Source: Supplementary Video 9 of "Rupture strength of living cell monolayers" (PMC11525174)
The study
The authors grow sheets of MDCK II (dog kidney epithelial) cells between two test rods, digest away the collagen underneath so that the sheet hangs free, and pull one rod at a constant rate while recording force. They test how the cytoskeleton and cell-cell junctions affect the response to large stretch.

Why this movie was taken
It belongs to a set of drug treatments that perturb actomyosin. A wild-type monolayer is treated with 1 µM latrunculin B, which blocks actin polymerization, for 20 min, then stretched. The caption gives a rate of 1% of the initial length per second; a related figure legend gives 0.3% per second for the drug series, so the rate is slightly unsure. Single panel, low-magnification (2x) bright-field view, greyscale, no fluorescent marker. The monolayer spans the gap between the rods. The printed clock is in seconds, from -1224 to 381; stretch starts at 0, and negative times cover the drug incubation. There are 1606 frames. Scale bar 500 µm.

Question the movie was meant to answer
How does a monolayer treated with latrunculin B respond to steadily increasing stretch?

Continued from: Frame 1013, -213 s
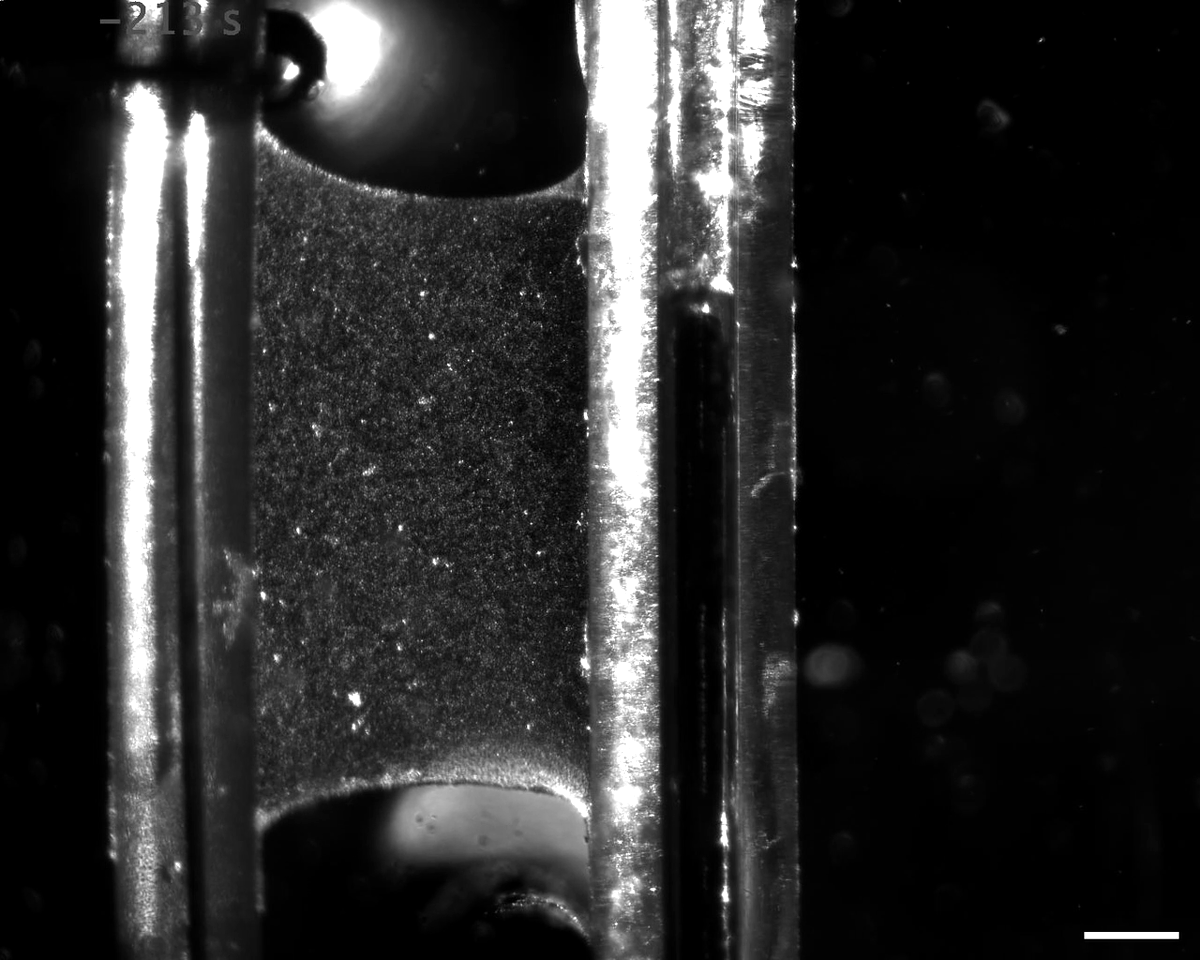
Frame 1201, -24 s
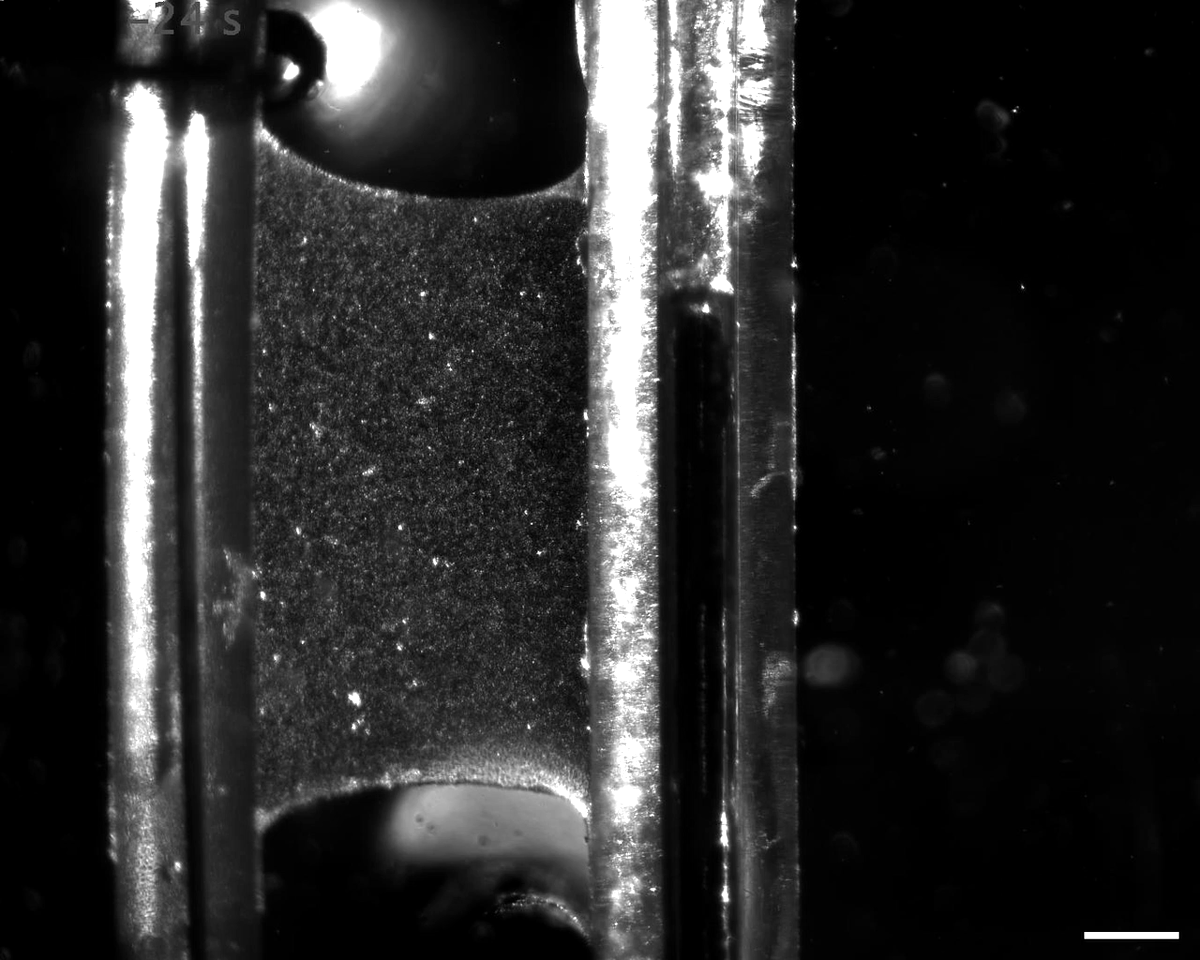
The monolayer reaches the end of its 20 min in latrunculin B almost settled. Over these 190 s the specks shift by no more than about 2 µm, the free edges move by a few micrometres at most, and the scatter from the tissue levels off at some 20% above its starting value. Since the start, the sheet has lengthened internally by a little under 2% between the fixed rods, whereas the paper's DMSO-treated sheet shortened by more than 4% over a similar time. The drug's effect on resting shape is thus small but opposite in direction to the control, as expected when actomyosin pull is lost, although any actin that resists the drug cannot be seen here.

The cells enter the stretch as an intact sheet, with no visible hole or tear from which a crack could start. Pulling will shift the demand on them: their junctions, so far loaded only by residual tension, must transmit a rising external force. If the cortex is as depleted as expected, keratin and desmosomes should carry a larger share of that force than in untreated cells.

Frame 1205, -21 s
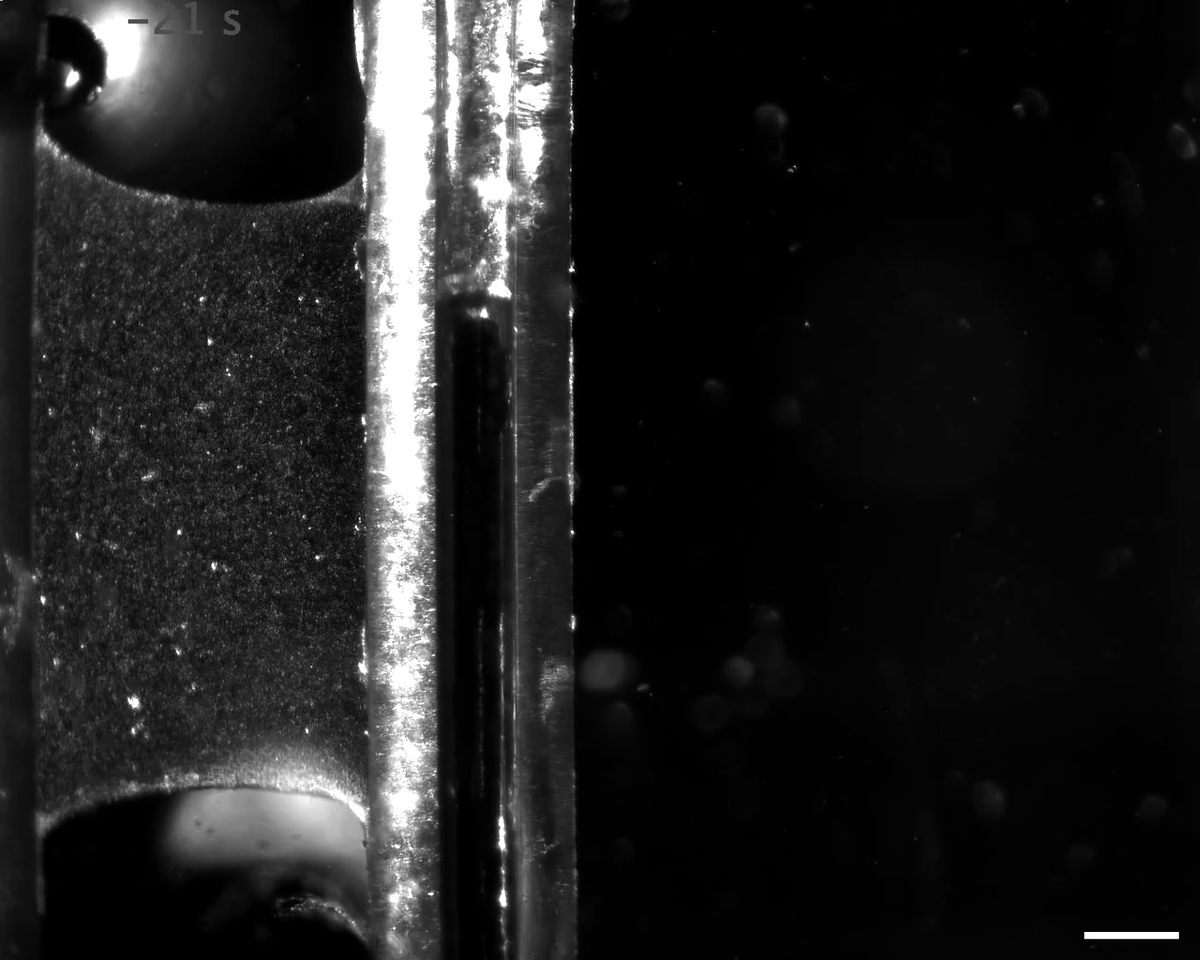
The monolayer has not deformed in these 3 s, and no stretch has been applied yet. The whole assembly jumps sideways by about 1.2 mm, but both rods, the sheet, its embedded specks and the debris floating nearby all move together, so this is the field of view being repositioned, probably to leave room for the moving rod. Strain has to be read from the distance between rods, which stays near 1.7 mm.

The cells also tolerate any handling involved: both free edges keep their inward bow, neighbouring specks keep their spacing, and no hole or detachment appears in the visible part of the sheet. One rod is now partly out of view, but the sheet's margin along it can still be seen. The latrunculin-treated cells therefore still enter the stretch as a continuous sheet, with their junctions and remaining cytoskeleton carrying only residual tension.

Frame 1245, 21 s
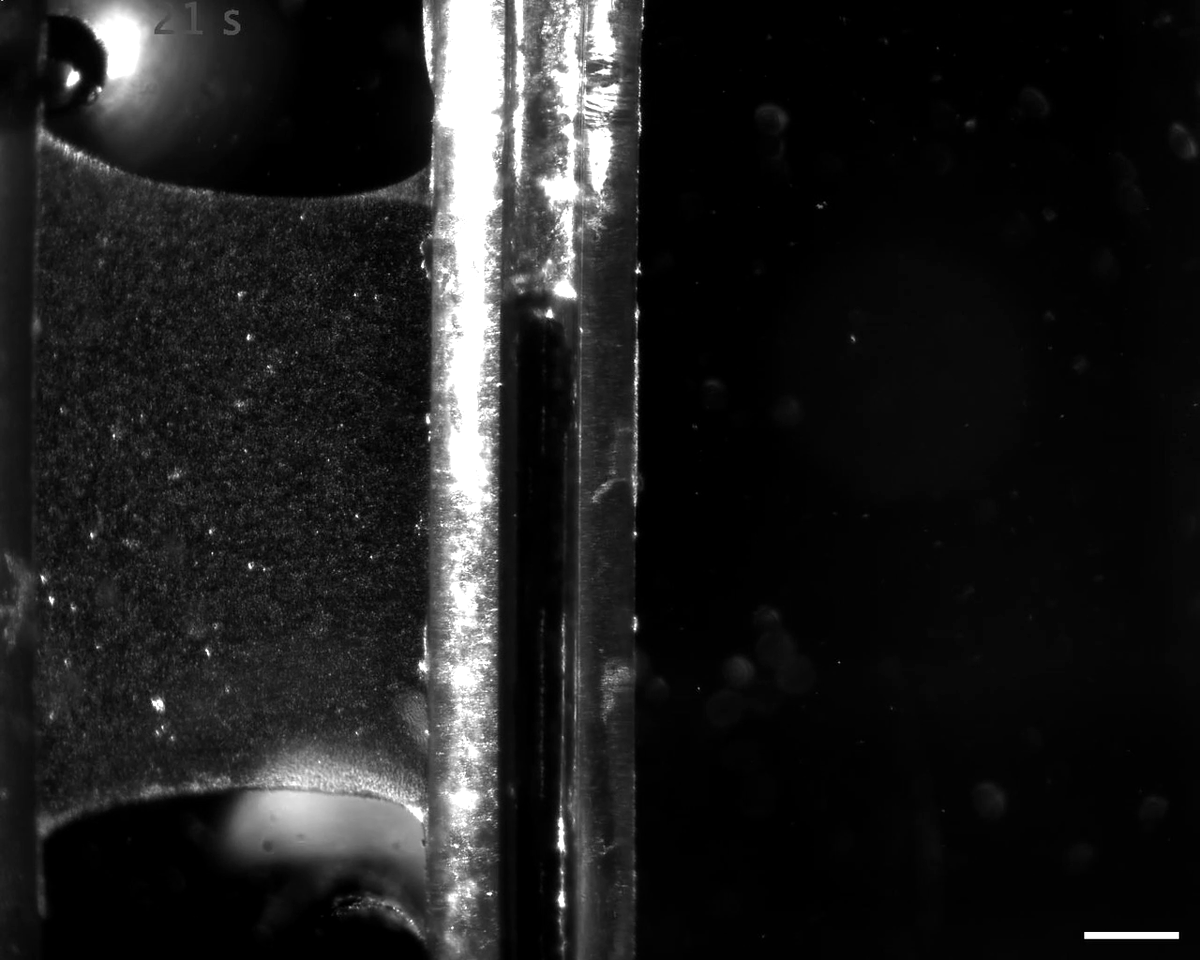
The cells are now being stretched and carry the load as one continuous sheet. Pulling starts at about 0 s and proceeds steadily: the gap between the rods grows by some 0.36 mm to about 2.1 mm by 21 s, roughly 20% strain, which supports the captioned rate of about 1% per second for this movie. Central specks separate by about 16%, so most of the extension is shared across many cells. Beside the stationary rod the specks move about 70 µm, some three times what uniform strain predicts, so sheet overlapping that rod is being drawn off it or cells there yield more.

The sheet's waist does not narrow; one free edge even shifts outward by about 30 µm. Its area therefore increases, and if cell volume is conserved the cells must be thinning. The grain's loss of about a fifth of its brightness fits this, although a change in tilt or focus could also dim it.

No tear or detachment is visible, so junctions and the residual cytoskeleton survive this moderate strain. How much of the load keratin bears cannot be judged without force.

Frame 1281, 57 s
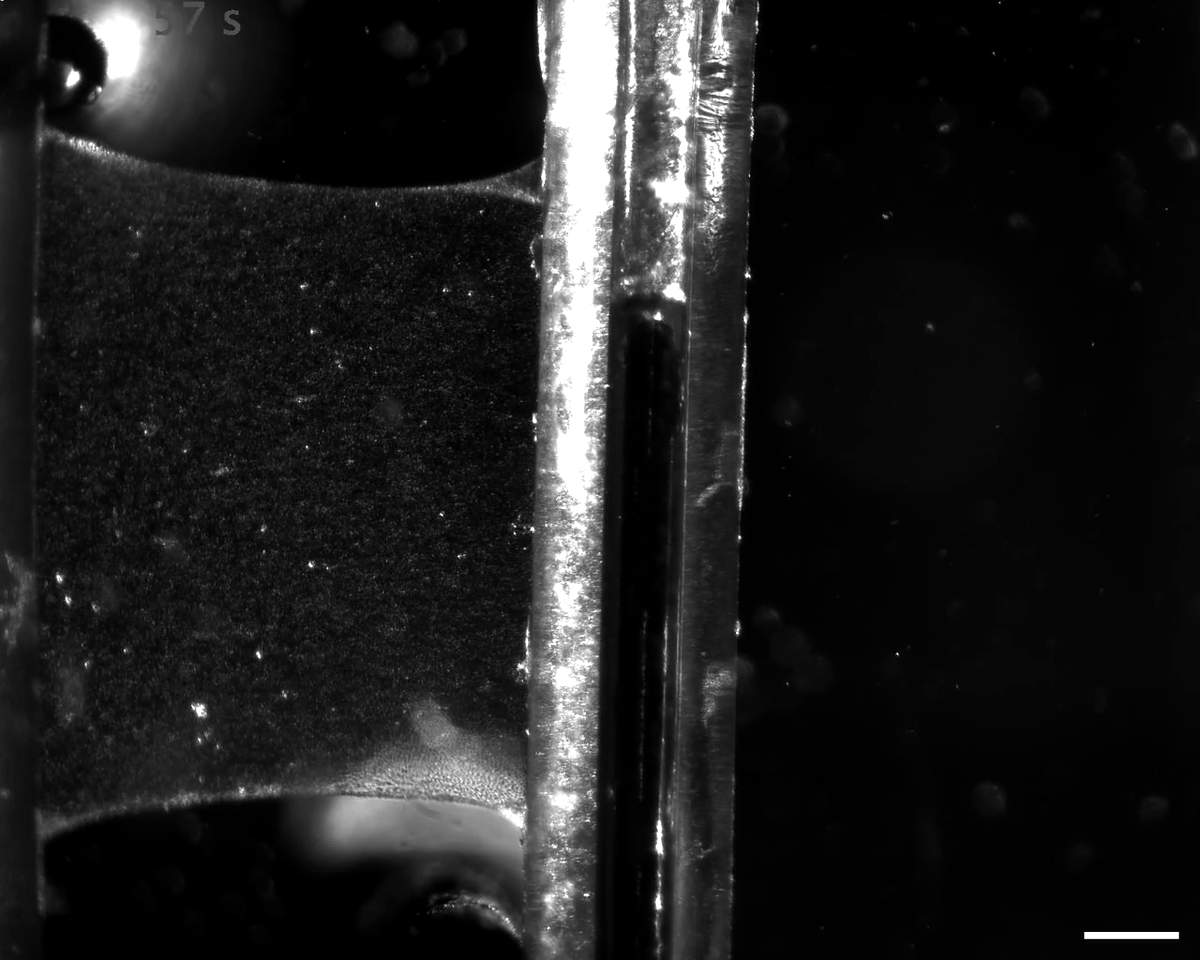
The cells keep stretching as one sheet, now to roughly half again their resting length: the gap grows steadily from about 2.1 to 2.7 mm, about 53–55% strain. The cells themselves lag behind: central specks separate by about 22% in this interval, against 27% for the gap, and have lengthened by only about 40% since rest. The difference lies largely beside the stationary rod, where cells may be extending more or overlapping sheet may be drawn off the rod.

The waist does not narrow and widens by perhaps 50–90 µm, so area rises with length and the cells must be thinning if volume is conserved. The fainter grain supports this. The moving rod has tilted slightly, straining one side more; pull from the sheet could contribute, as could the mount.

No tear opens, and the sheet's corner at the moving rod is drawn into a tapered wedge without detaching. Junctions thus still transmit load despite probable loss of cortical actin, with keratin perhaps beginning to engage.

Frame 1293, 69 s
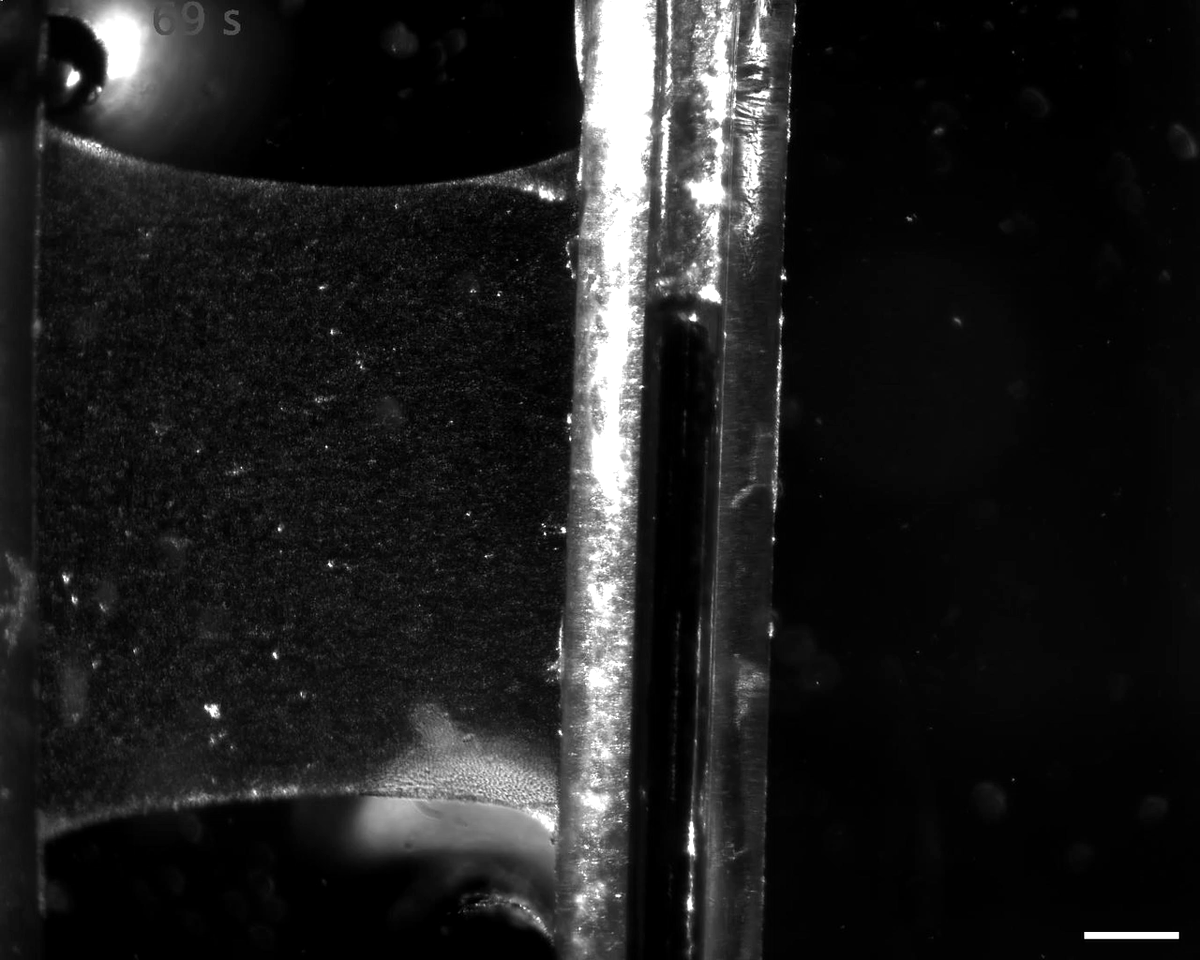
The cells keep lengthening as one sheet, now to about 65% strain: the gap grows steadily by about 0.19 mm in 12 s, with no sudden slip or recoil. The waist still does not narrow measurably, so the cells must keep thinning if their volume is conserved.

Extension remains uneven, and the excess now appears at both ends. Specks in the central sheet separate by only about 5%, against 7% for the whole gap, while the strips beside each rod lengthen by roughly 15%. Either cells there are yielding more, or overlapping sheet is being drawn off the rods; the darker strip beside the moving rod fits local thinning, though tilt could contribute.

At one corner of that rod, a bright line strengthens beneath the tapered wedge. It is probably a fold or concentrated strain, possibly an early separation, but no clear opening is visible. Elsewhere junctions still transmit load, with keratin plausibly contributing more as cells lengthen.

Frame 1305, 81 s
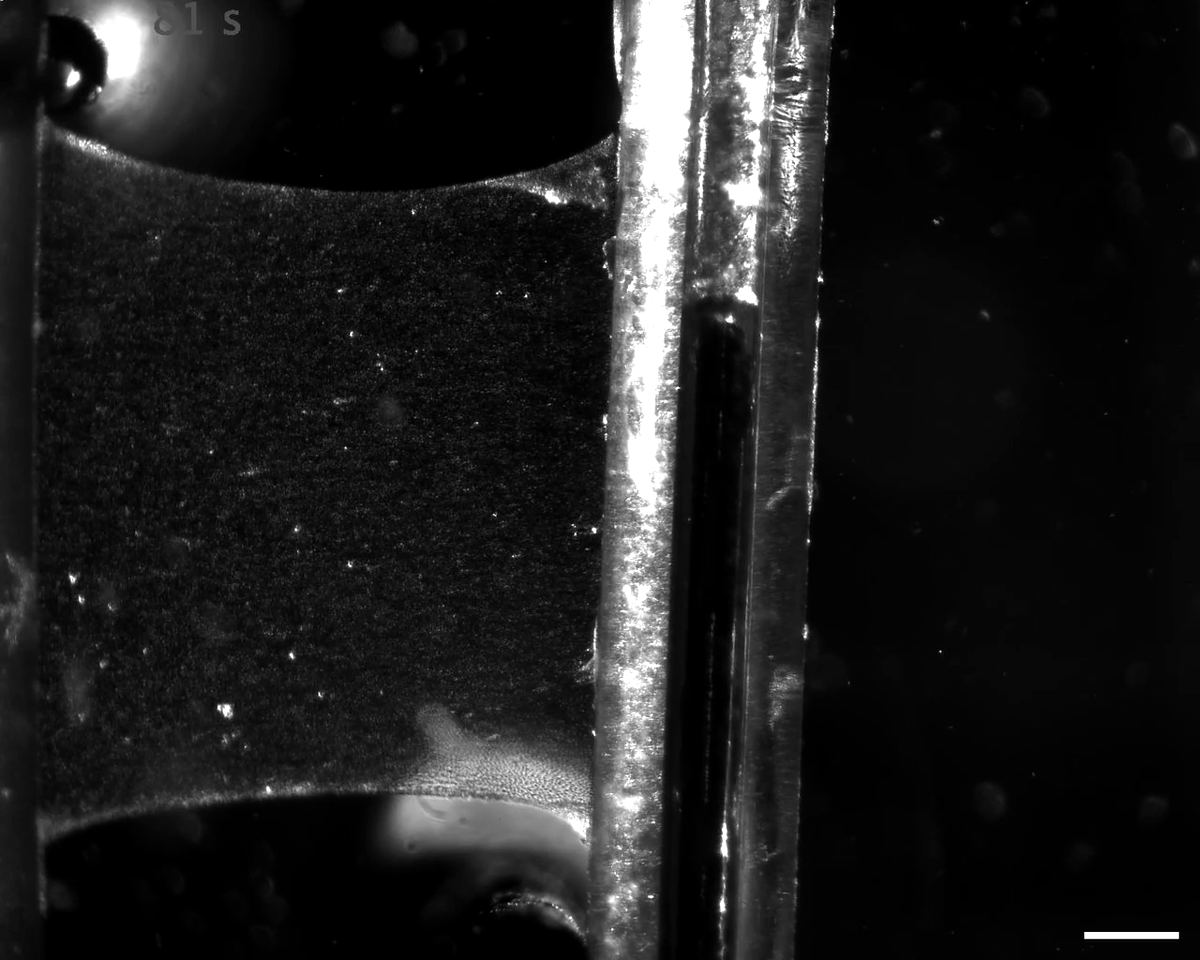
The cells continue to share the load as one sheet, and the gap grows steadily from about 2.80 to 2.99 mm, roughly 75% strain. Extension remains uneven: specks in the central sheet separate by about 5%, against nearly 7% for the whole gap, so more lengthening still occurs beside the rods.

The corner at the moving rod now suggests one reason. The grainy tissue wedge there enlarges gradually, and its free edge meets the rod some 80 µm further out, without any visible opening. Cells that overlapped the rod are probably being peeled or drawn into the gap, though local stretching could contribute. The bright line beneath the wedge would then be a fold or former margin; its lack of opening weakens the early-separation reading.

The waist may have begun to narrow, by 20–40 µm at most. Elsewhere no hole appears, so junctions and the residual cytoskeleton, plausibly including keratin, still bridge the gap despite probable cortical actin loss.

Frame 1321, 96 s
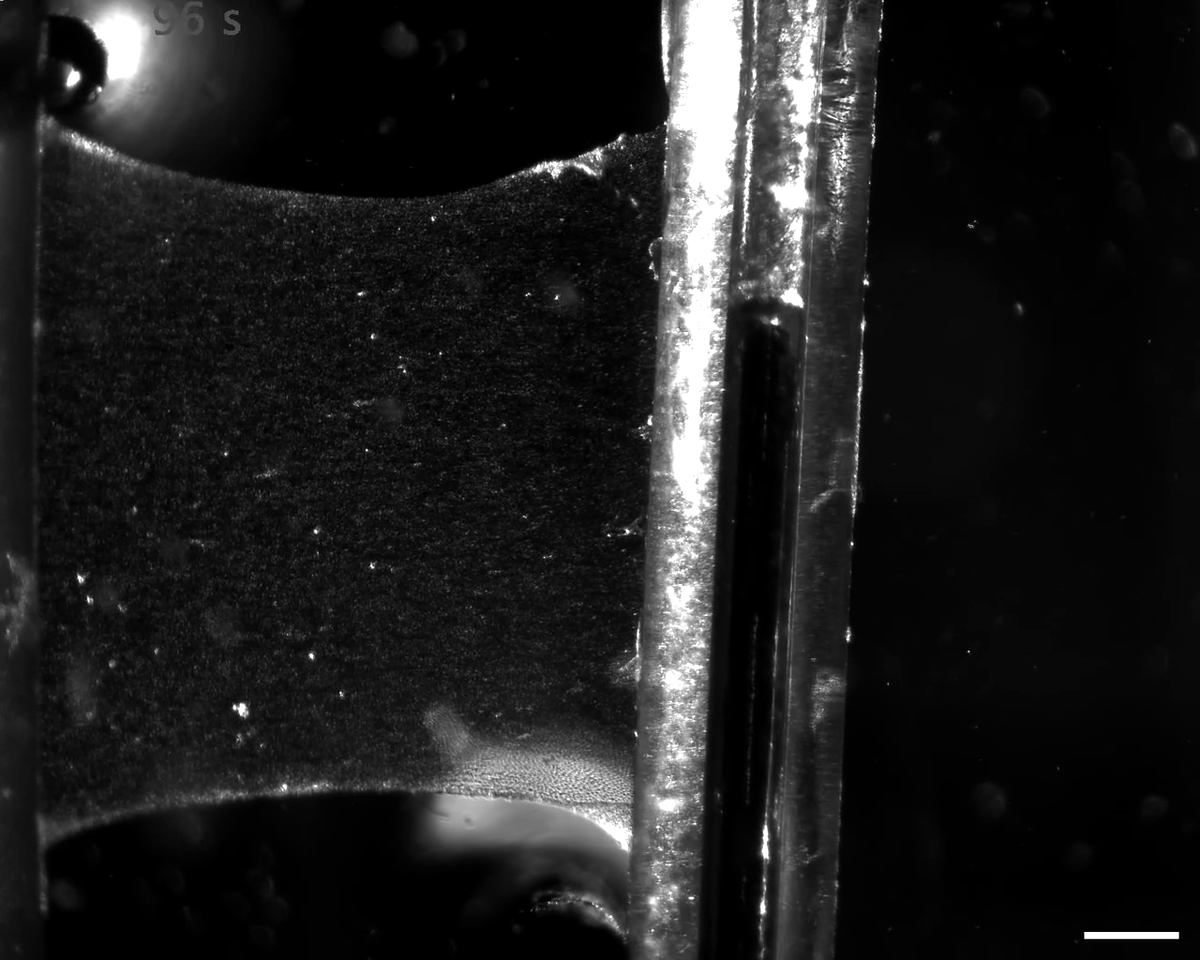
The cells still carry the stretch as one sheet, now to nearly 90% strain: the gap grows steadily from about 2.99 to 3.21 mm. The local change is at the moving rod's corner. Between about 84 and 90 s, the grainy wedge shrinks to a ragged, strongly scattering clump at the free edge, its inner bright line moves outward by roughly 150 µm, and the margin loses its smooth curve. A double-layered flap of cells has probably unfolded or peeled off the rod, favouring the fold reading over an early crack, though a small tear limited to that flap is possible. Sheet still reaches the rod at this corner.

Elsewhere, central specks separate by about 5%, against 7% for the gap, so cells or tissue released near both rods supply the excess. The waist narrows by about 30 µm at most. No hole opens, so junctions and the residual cytoskeleton, plausibly with keratin taking more load, still hold cells together.

